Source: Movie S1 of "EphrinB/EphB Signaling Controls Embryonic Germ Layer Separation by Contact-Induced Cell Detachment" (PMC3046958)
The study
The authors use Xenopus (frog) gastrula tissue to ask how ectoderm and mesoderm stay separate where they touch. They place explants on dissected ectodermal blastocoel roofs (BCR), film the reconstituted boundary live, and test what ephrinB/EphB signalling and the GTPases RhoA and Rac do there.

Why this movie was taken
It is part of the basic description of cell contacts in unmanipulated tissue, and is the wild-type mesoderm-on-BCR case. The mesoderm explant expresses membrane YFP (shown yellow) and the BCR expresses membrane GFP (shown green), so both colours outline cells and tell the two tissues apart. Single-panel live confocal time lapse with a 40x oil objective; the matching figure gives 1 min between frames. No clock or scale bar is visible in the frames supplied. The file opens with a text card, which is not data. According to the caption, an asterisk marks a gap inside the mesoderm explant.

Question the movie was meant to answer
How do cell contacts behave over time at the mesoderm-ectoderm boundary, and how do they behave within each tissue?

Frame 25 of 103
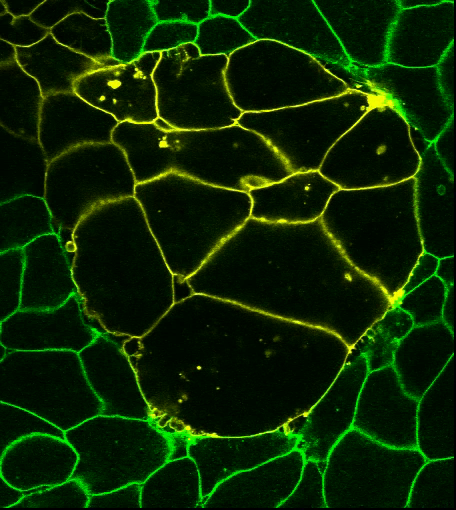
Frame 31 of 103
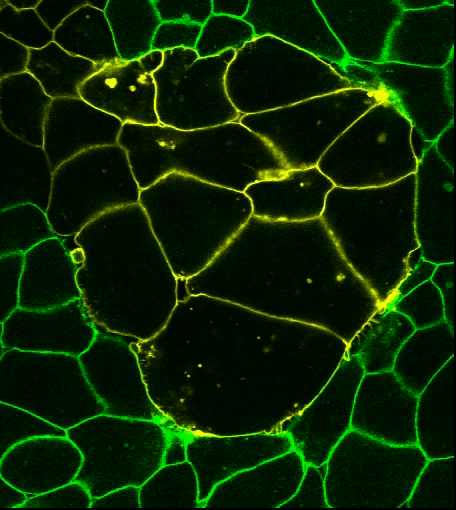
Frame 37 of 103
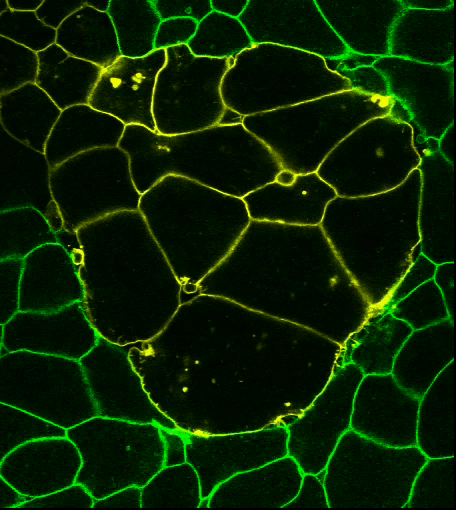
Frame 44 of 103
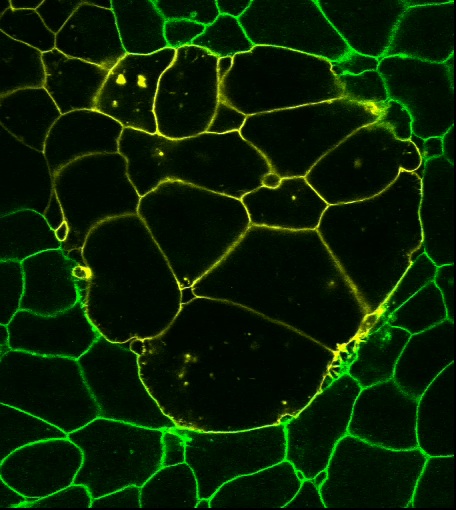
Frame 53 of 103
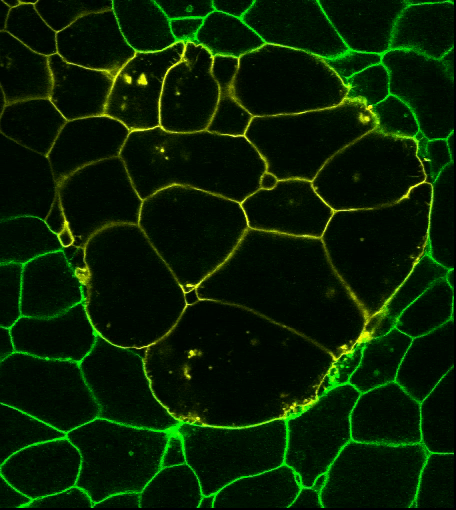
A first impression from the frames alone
YFP rings become bright mesoderm-marked clumps beside the ectoderm as mesoderm retreats. Seen: one small YFP ring appears at the border by frames 24-25 and another by about 44. Both persist for most of the movie, stay with the ectoderm edge while the mesoderm margin draws away, and later become compact bright clumps within GFP-rich membrane (about 88-103). Established: ephrin-Eph contacts can be cleared by trans-endocytosis, and migrating cells can leave membrane remnants. Inference: mesoderm membrane may be left behind or taken up by ectoderm, although a still-connected process crossing the plane is equally possible.

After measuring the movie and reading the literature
A mesoderm bleb breaks up beside the ectoderm
At the border between two frog embryo tissues, one small bubble on a mesoderm cell lasted to the end of the movie, broke into bright clumps and was partly surrounded by ectoderm membrane, but a single optical slice cannot show whether it was ever cut off or taken up.

What is missing comes first. Whether mesoderm membrane is left behind or taken up needs z-stacks, bleaching or an endosome label; none exists here. The one available test, a dark gap between object and mesoderm, did not show a cut: YFP there never reached background and strands were seen at frames 82-94.

What is seen is this. Of the two rings reported, both are real but only one behaves as described. Ring 1 begins as a stub on a mesoderm cell at frames 21-23, swells at 24 and is a closed ring at 25, so it looks like a bleb. It stays mostly hollow to about frame 70, then shows a side clump and internal spots, and ends as two or three clumps. The mesoderm margin moves from 4-7 to 13-14 px from its centre, a visible gap of only a few pixels. GFP lies around more of it at frames 86-96 (0.52-0.69 of directions) than at 26-50 (0.06-0.29), but the value was 0.15 at frame 84 and fell to 0.40-0.48 at the end. A focus or gain step at frames 62-66 precedes the break-up and may shape it.

Ring 2 is the swollen end of a mesoderm-mesoderm contact, with a stem, and stays attached. There the first reader's alternative, a connected process, is the better reading.

A third structure was not in the first report: one vesicle with both colours appears at frame 59 inside the outline of a mesoderm cell (GFP excess 128 against cytoplasm 17), fades out at 70-73 and is followed by a GFP spot to 103. Uptake of ectoderm membrane and an indentation from another plane are both open.

The cause is untested. Similar rings or bodies occur in 4 of 5 other movies, including the ectoderm-ectoderm control and ephrinB1-depleted ectoderm, and Figure 4D shows one too. That speaks against a repulsion-specific event. The full sequence was seen in 0 of those 5.

The passages searched in the source paper do not mention the rings; Figure 1B crops this flank away and Movie S3 arrows a like ring as a protrusion. Figures 2, 3, 5-9 and S1-S7 stayed unopened because the calls ran out. The nearest paper opened, on frog gastrula endoderm, already reports ephrinB1-dependent trans-endocytosis on retraction. What remains is one incomplete example at a different border: a lead worth z-stacks, not a finding about repulsion.

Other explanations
1. Still-connected process crossing the plane. For: residual gap signal and strands, the focus or gain step, and ring 2's plain stem. Against: ring 1 splits into separate clumps. Ring 1 about 45%; ring 2 about 85%.
2. Ordinary bleb or debris, cleared as waste, with no link to repulsion. This concerns the cause, so it overlaps with the best explanation. For: similar rings in the ectoderm-ectoderm control and on ephrinB1-depleted ectoderm. Against: the parent cell keeps an intact outline in the frames viewed; no death marker. About 45% as the reason.
3. EphB/ephrinB trans-endocytosis or trogocytosis. For: right pair of tissues, partial GFP wrapping, a mixed-colour vesicle in the opposite cell. Against: no Eph or ephrin label, starts by outgrowth, similar rings where repulsion is absent or reduced. About 12% for ring 1.
4. For the f59 vesicle (n = 1): ectoderm membrane taken up by mesoderm about 40%; a protrusion or indentation from another plane about 50%; it appears whole within one frame, which fits entry into the plane.
5. Artefact making the whole event (splice, display): under 3%. Focus step shaping the apparent break-up: about 20%.

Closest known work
NEAREST, opened: PMC5589415 (Wen and Winklbauer 2017, passages). Xenopus gastrula endoderm retracts trailing edges by ephrinB1-dependent macropinocytosis and trans-endocytosis, with vesicles inside vesicles. Same: frog gastrula, membrane transfer on retraction. Differs: endoderm cells within one tissue, not a bleb at the ectoderm-mesoderm border. What would be left as new is only the place and the form: one long-lived mesoderm bleb at that border, with uptake unproven.
PMC6781437 (Gulp1, passages opened): two-way EphB/ephrinB trogocytosis in cultured cells, and a role in frog vegetal cells; small labelled clusters, not a ring.
PMC4172438 and PMC5537356 (passages opened): same border; matched passages give attachment cycles and tension, no membrane transfer. PMC5537356 states that single ectoderm cells bleb and mesoderm cells do not, which counts somewhat against calling ring 1 a bleb.
Abstracts only: PMC5836524 (EphB2 trans-endocytosis in cell lines), PMC5133614 (vesicle release with blebbing in chick skin), PMC13522565 (embryonic epithelia clearing apoptotic cells).

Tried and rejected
Scission from a dark gap: came out against or undecided. GFP inside the clumps: unreadable because of clipping and subtraction. Late rise of total YFP as accumulation: not used, since the disc includes the margin and the centroid jumps between clumps; those jumps also blur the late distances. Ring 2 as a second left-behind clump: rejected. Specificity to repelling borders: not supported. First vesicle photometry crashed, redone in a check. My first version called the movie free of repeats or splices; checks show a near-duplicate at f3-4 and a step at f62-66, so that is withdrawn.

